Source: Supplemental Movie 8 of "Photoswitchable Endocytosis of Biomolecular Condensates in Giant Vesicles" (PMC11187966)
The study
The authors make giant unilamellar vesicles (GUVs) containing a light-sensitive lipid, azo-PC, bring them into contact with droplets (condensates) of the soybean protein glycinin, and test how light affects the interaction. There are no living cells. UV light (365 nm) switches azo-PC from its trans to its cis form; blue light switches it back.

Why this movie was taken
It is an additional example of a vesicle-condensate pair exposed to UV. The GUV is POPC:azo-PC 1:1, with its membrane labelled by 0.1 mol% Atto-647N-DOPE (green). The condensate is labelled with 10 µM of the water-soluble dye Sulforhodamine B (magenta). Single panel, confocal cross-section. The clock (mm:ss) runs from 00:00 to 00:42; the words "UV light" mark the irradiation period. Scale bar 5 µm.

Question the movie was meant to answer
Do the shape of the vesicle and its contact with the condensate change when UV light is switched on, and if so, how and how fast?

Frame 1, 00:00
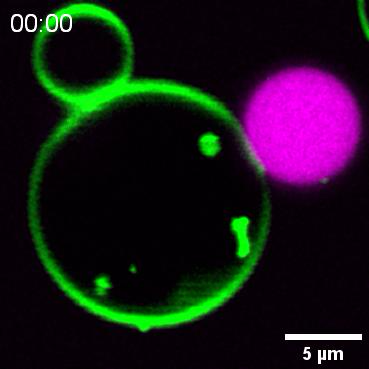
This is a cell-free wetting system: a fluid lipid bilayer encloses a vesicle about 16 µm wide, which touches a glycinin condensate about 7.5 µm wide. The protein droplet behaves as a liquid, and its interfacial tension keeps it round. How far it spreads on the membrane depends on the balance between their affinity, that interfacial tension, and the membrane's tension and spare area. Half of the membrane lipid is azo-PC. In other work on azo-PC bilayers, UV bends its tail from trans to cis, so each lipid takes up more area and the bilayer becomes thinner and softer. The experiment asks whether this added area lets vesicle and droplet remodel each other.

No UV label is shown yet, so azo-PC is presumably mostly trans. The vesicle wets the droplet only weakly: the contact is a short patch of roughly 3 µm, and both bodies stay almost circular, which suggests a fairly taut membrane with little free excess area. Some lipid is held in small structures within the lumen, and a smaller vesicle adheres to the large one; whether their membranes are continuous cannot be judged here. The uneven Atto-647N-DOPE signal around the rim probably reflects dye orientation relative to the laser polarization, not lipid domains.

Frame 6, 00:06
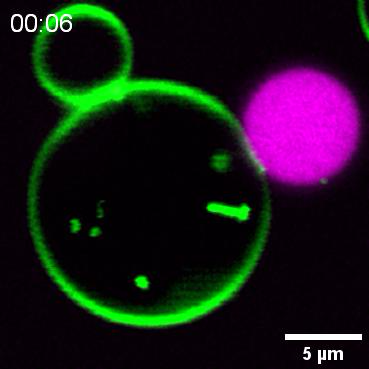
The vesicle-condensate pair holds steady before irradiation: no UV label has appeared, and over six seconds the vesicle's outline, the round droplet and the short contact patch between them do not measurably change. The wetting therefore looks settled on this timescale, giving a baseline for the UV response. The smaller adhering vesicle also stays in place.

What moves is lipid outside these main outlines. In the lumen, lipid structures drift and tumble without a common direction, some passing in and out of the optical section, as expected for thermal motion in a watery interior. One lies against the inner face beside the small vesicle at 00:02-00:03. The dumbbell-shaped body near the condensate side swings through a large angle and briefly appears as a broad patch at 00:02-00:03, so it is probably a flattened, disc-like vesicle seen alternately face-on and edge-on, although rotation during the scan could smear its shape. Such mobility argues against rigid attachment to the outer membrane, but a thin, unresolved tether remains possible.

On the outer face, a small bump seen at 00:00, 00:03 and 00:05 shifts nearly 5 µm along the rim toward the condensate. If it is one object, it is probably a speck or bud riding on the fluid bilayer.

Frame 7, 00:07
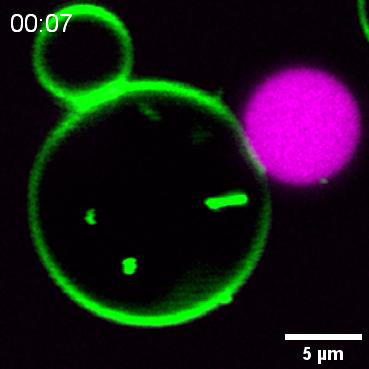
The large vesicle and its weakly wetted condensate remain at their pre-irradiation balance: no UV label is shown, and neither the round outlines nor the short contact patch change measurably. The adhering vesicle keeps its broad contact too.

The small bump on the outer face, on the side away from the small vesicle, is in view again, about 1 µm further along the rim than at 00:05. A speck that keeps to the rim while changing place is probably attached to the fluid bilayer and diffusing with it. What is new is a fainter speck on the arc between the small vesicle and the droplet, which could be debris drifting into the optical section or a small bud or tube. Without the UV label, neither should be read as a response to azo-PC switching.

In the lumen, the elongated body turns by roughly 15-20° and the compact particle shifts just over 1 µm, about what thermal diffusion in water would give micrometre-sized lipid structures in a second.

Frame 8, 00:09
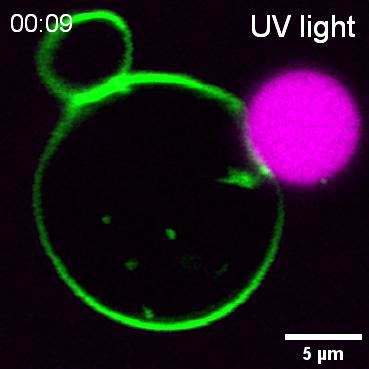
UV has come on, and the membrane responds within about two seconds: it begins to wrap the condensate. The contact lengthens from just over 3 µm to about 5 µm, and the bilayer there turns concave, following the droplet's face. The droplet stays nearly round, so the membrane does most of the bending. Trans-to-cis switching of azo-PC probably relaxes membrane tension and frees area, letting adhesion and the condensate's interfacial tension draw the bilayer around it. Adhesion itself may also strengthen: in other membranes, looser lipid packing makes glycinin wet more (PMC11926106). The movie does not separate the two.

The large vesicle's cross-section widens by about 4%. Its lumen cannot gain the matching volume by water permeation this fast, so the vesicle has probably changed shape or shifted in height. The crisper rim, and the loss of most of a diffuse lipid haze that had lined the inner face away from the small vesicle, suggest a section nearer the equator. The small vesicle becomes less round but stays attached, consistent with a slacker membrane.

The two outer specks are gone from view, while a diffuse lipid patch lies beside the contact inside the lumen. It may be the elongated body reoriented, or newly folded membrane.

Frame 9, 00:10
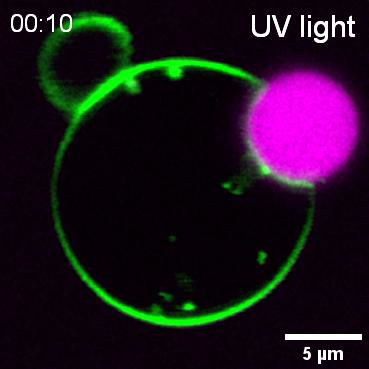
The vesicle membrane is now engulfing the condensate quickly. In about one second, the contact arc grows from roughly 5 to 9 µm and covers about 40% of the droplet's cross-section outline. The vesicle moves about 1.5 µm onto the droplet, which stays in place and nearly round, so the droplet's interfacial tension still holds its shape while the softer bilayer bends around it. UV-freed area, presumably from cis azo-PC, is probably being spent on adhesion, because the rest of the vesicle stays smoothly rounded rather than floppy. The brightest lipid on the contact remains where its edge lay before UV, so the new contact forms on both sides of the old one.

The cross-section widens by another 5% or so. Lumen fluid displaced by the droplet would explain only about 1%, so flattening or a shift of the section probably adds the rest.

Two lipid structures, each just under 1 µm, now sit on the membrane's inner face near the small vesicle. They may be inward buds storing excess area, but a similar body lay along this stretch before UV, so lumen particles brought into the section are at least as likely. The patch beside the contact seems joined to it by faint lipid signal, which mildly favours attachment.

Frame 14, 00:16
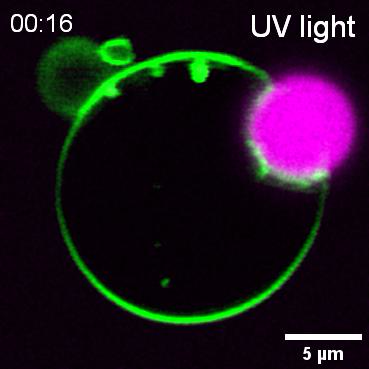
The vesicle has wrapped about half of the condensate and then nearly stalled. The contact arc grows from roughly 9 to 10.5 µm, mostly by 00:12, far slower than the earlier 4 µm in one second. The contact line advances mainly on the side away from the small vesicle. Azo-PC may be near its photostationary state, or adhesion may now be balanced by renewed membrane tension. Lipid signal at the contact is uneven; it is thick at that advancing edge, close to where a lipid speck had sat on the droplet, so the membrane may have met it there. Folds could also contribute.

The droplet's section narrows from about 7.2 to 6.9 µm while staying round, and the adhering vesicle's ring becomes a diffuse disc that probably marks its cap. A liquid droplet is unlikely to lose that much volume in seconds, so the wrapped assembly has probably tilted or shifted in height.

Lipid bodies up to about 1.3 µm long lie beside the inner face of the free membrane from 00:12 onward, changing in number and place. They may be inward buds, but lipid lay along the same stretch before UV and the body at 00:12 is set off from the membrane by a thin gap, so some are probably lumen particles. A ring-shaped vesicle about 2 µm wide appears beside the adhering vesicle; its origin is not visible.

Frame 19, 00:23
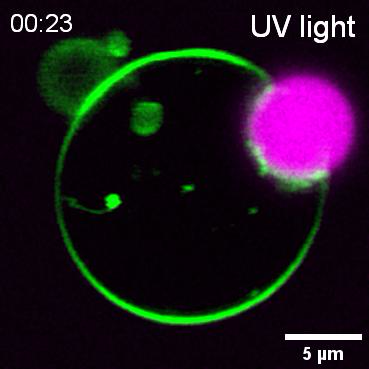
The vesicle-condensate pair has reached a plateau under continued UV: the bilayer still wraps about half of the round droplet, and neither the contact arc nor the vesicle's width measurably changes in seven seconds. Most azo-PC switching is probably complete, with wrapping held by a balance of adhesion, interfacial tension and membrane tension.

The membrane may also store some area inward. At 00:23 a thin, curved lipid filament, roughly 3.5 µm long, runs from its inner face to a bulb about 1 µm wide. This is the clearest sign yet of a membrane tubule. Its sudden appearance suggests it swung into the section rather than grew within a second. Such a tubule holds little area: even if 0.2 µm thick, it would account for about 2 µm², against nearly 80 µm² of membrane over half the droplet. It therefore does not show by itself that much spare area remains.

The largest body at the inner face leaves its place by 00:20. A vesicle of about 2-2.5 µm appears beside it at 00:19, then drifts into the lumen; whether it pinched off, remains tethered or was already there is not visible.

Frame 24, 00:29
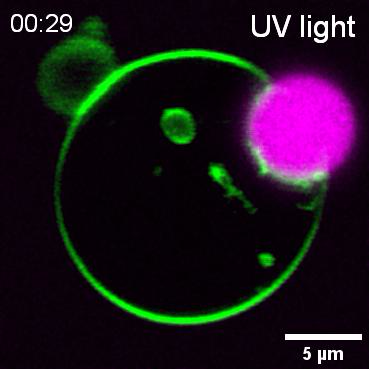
The wrapped state remains at its plateau under continued UV: the bilayer still covers about half of the round condensate, and contact arc and vesicle width do not measurably change in six seconds. Meanwhile, the lipid inside the vesicle keeps rearranging. From 00:25, thin, branched-looking filaments appear in the lumen near the contact. At 00:28 one runs to the bright lipid spot on the wrapped membrane, and a fainter thread leaves the contact near its edge and runs beside the free membrane. At 00:29 a structure about 4.5 µm long, thicker at one end, lies in the lumen. They are probably flexible membrane tubules crossing the section, and the link at 00:28 favours attachment of at least one. Apparent branches could be overlapping tubes or motion during the scan.

The earlier filament is out of view by 00:24 and its bulb by 00:25, but a hazy body of similar size lies near the same place at 00:27. This fits movement through the section, although detachment cannot be excluded. The lumenal vesicle, about 2.3 µm wide, shifts roughly 2 µm, about what free diffusion predicts for that size, so it is probably not tightly tethered. A brief bump on it at 00:28 may be a passing lipid body.

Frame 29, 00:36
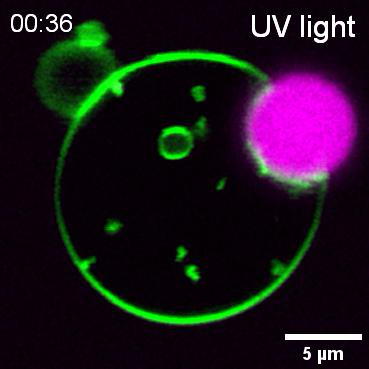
The wrapped state holds under continued UV: the bilayer still covers about half of the round condensate, and contact and vesicle width do not measurably change. About 20 s of near-standstill after a rise of a few seconds argues for a settled balance rather than slow creep.

Excess lipid keeps rearranging inside. At 00:31 the lumenal filament shows two thicker parts joined by a thin thread; by 00:32 it is gone from view, and by 00:36 several separate bodies about 0.5-1 µm long are scattered through the lumen. The filament may have pearled or broken, but rotation out of the section, or tubules cut crosswise, would look the same. A body near the small vesicle stays at the inner face from 00:32 to 00:36, which favours an attached bud or tubule there.

The lumenal vesicle sharpens from a hazy disc to a ring about 2.2 µm wide, so it has probably shifted in height. The small vesicle touching the adhering one also brightens, probably for the same reason.

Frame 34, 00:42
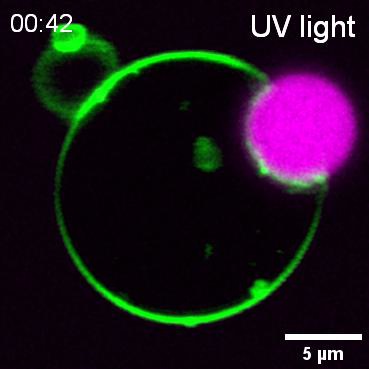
The wrapped state holds to the end under continued UV: the bilayer still covers about half of the round condensate, with no measurable change in contact or vesicle width. The main response is therefore a few seconds of wrapping, then a plateau of nearly 30 s. Its reversibility under blue light is not tested here.

The adhering vesicle changes from a diffuse disc back toward a ring while the droplet's section widens slightly to about 7.1 µm, so the assembly has probably drifted back in height without losing contact.

The lumenal vesicle drifts about 2 µm toward the condensate, in steps of roughly 1 µm that diffusion can explain. Its outline alternates between oval and nearly round, probably because a slack, UV-softened membrane fluctuates, though motion during scanning could contribute. By 00:42 it is a hazy disc, leaving focus.

A filament nearly 3 µm long crosses the section at 00:40, so not all tubules have broken up. Few lumenal bodies remain visible at 00:42. They may have left the section or been reabsorbed; the steady width cannot decide. Lipid beside the adhering vesicle persists but flattens along the inner face, supporting attachment there.

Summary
In this cell-free system, membrane mechanics and affinity set how far a vesicle wraps a liquid glycinin condensate. Adhesion and the droplet's interfacial tension favour wrapping, while membrane tension and bending oppose it. In other work, UV-switched cis azo-PC takes up more area and softens the bilayer, with giant vesicles gaining up to about 20% in area (PMC10625111).

From 00:00 to 00:07, without UV, the round vesicle and droplet shared a stable contact of about 3 µm. Between 00:07 and 00:09 UV came on, and the membrane turned concave over the droplet. The contact reached about 5 µm at 00:09, 9 µm at 00:10 and 10.5 µm by 00:16, mostly by 00:12. The bilayer then covered about half of the droplet's outline and held there to 00:42. The droplet stayed nearly round, so the membrane did most of the deforming. Freed area was probably spent mainly on this contact; lipid filaments in the lumen, which kept changing during the plateau, probably hold little by comparison.

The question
Yes. Under UV the vesicle changes from a nearly round body touching the droplet to one with a deep concave pocket that holds about half of it. The contact lengthens roughly threefold, starting within about two seconds, mostly complete in three to five, then steady for nearly 30 s. Frames 00:00 and 00:07 show the baseline, 00:09 and 00:10 the fast phase, and 00:16, 00:29 and 00:42 the plateau.

The movie answers the question clearly for this pair's contact and timing. It answers only partly for whole-vesicle shape and cause: one section cannot give volume or area, and this movie has no azo-free control, blue-light reversal or repeat. Elsewhere, POPC vesicles without azo-PC show no detectable response to UV (PMC10625111), and a companion recording from this study shows blue light undoing most of the wrapping and UV restoring it.

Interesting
1. Wrapping stops halfway. Adhesion may balance renewed tension, or the affinity of the switched membrane may itself set a half-wrapped state, since looser lipid packing strengthens glycinin wetting (PMC11926106). The stall is clear, its cause uncertain. Varying osmotic deflation, azo-PC fraction and salt, with tension measured by micropipette and contact angles read on free pairs, would separate these.

2. Thin filaments are first clearly seen inside after UV, one reaching the inner face and another the wrapped membrane. Inward tubulation could reflect negative spontaneous curvature, perhaps from unequal leaflet switching, whereas other azo-PC vesicles bud outward (PMC10625111). I am moderately sure that some are attached. Compact lumenal bodies, including some along the inner face, existed before UV and are no more numerous afterwards, so they are weak evidence of budding. Fast 3D imaging and photobleaching recovery would test continuity.

3. A bright lipid spot marks the contact's edge before UV and keeps nearly the same place on the droplet to 00:42, while the contact extends past it; a filament meets it at 00:28. It could be a fold, a tubule neck or pinned debris; I have low confidence in choosing. The vesicle's section also widens about 12%, the droplet's narrows about 7% and partly recovers, and the adhering vesicle goes from ring to disc and back toward a ring, so tilt or height shifts probably contribute. Super-resolution imaging, photobleaching and z-stacks would help.

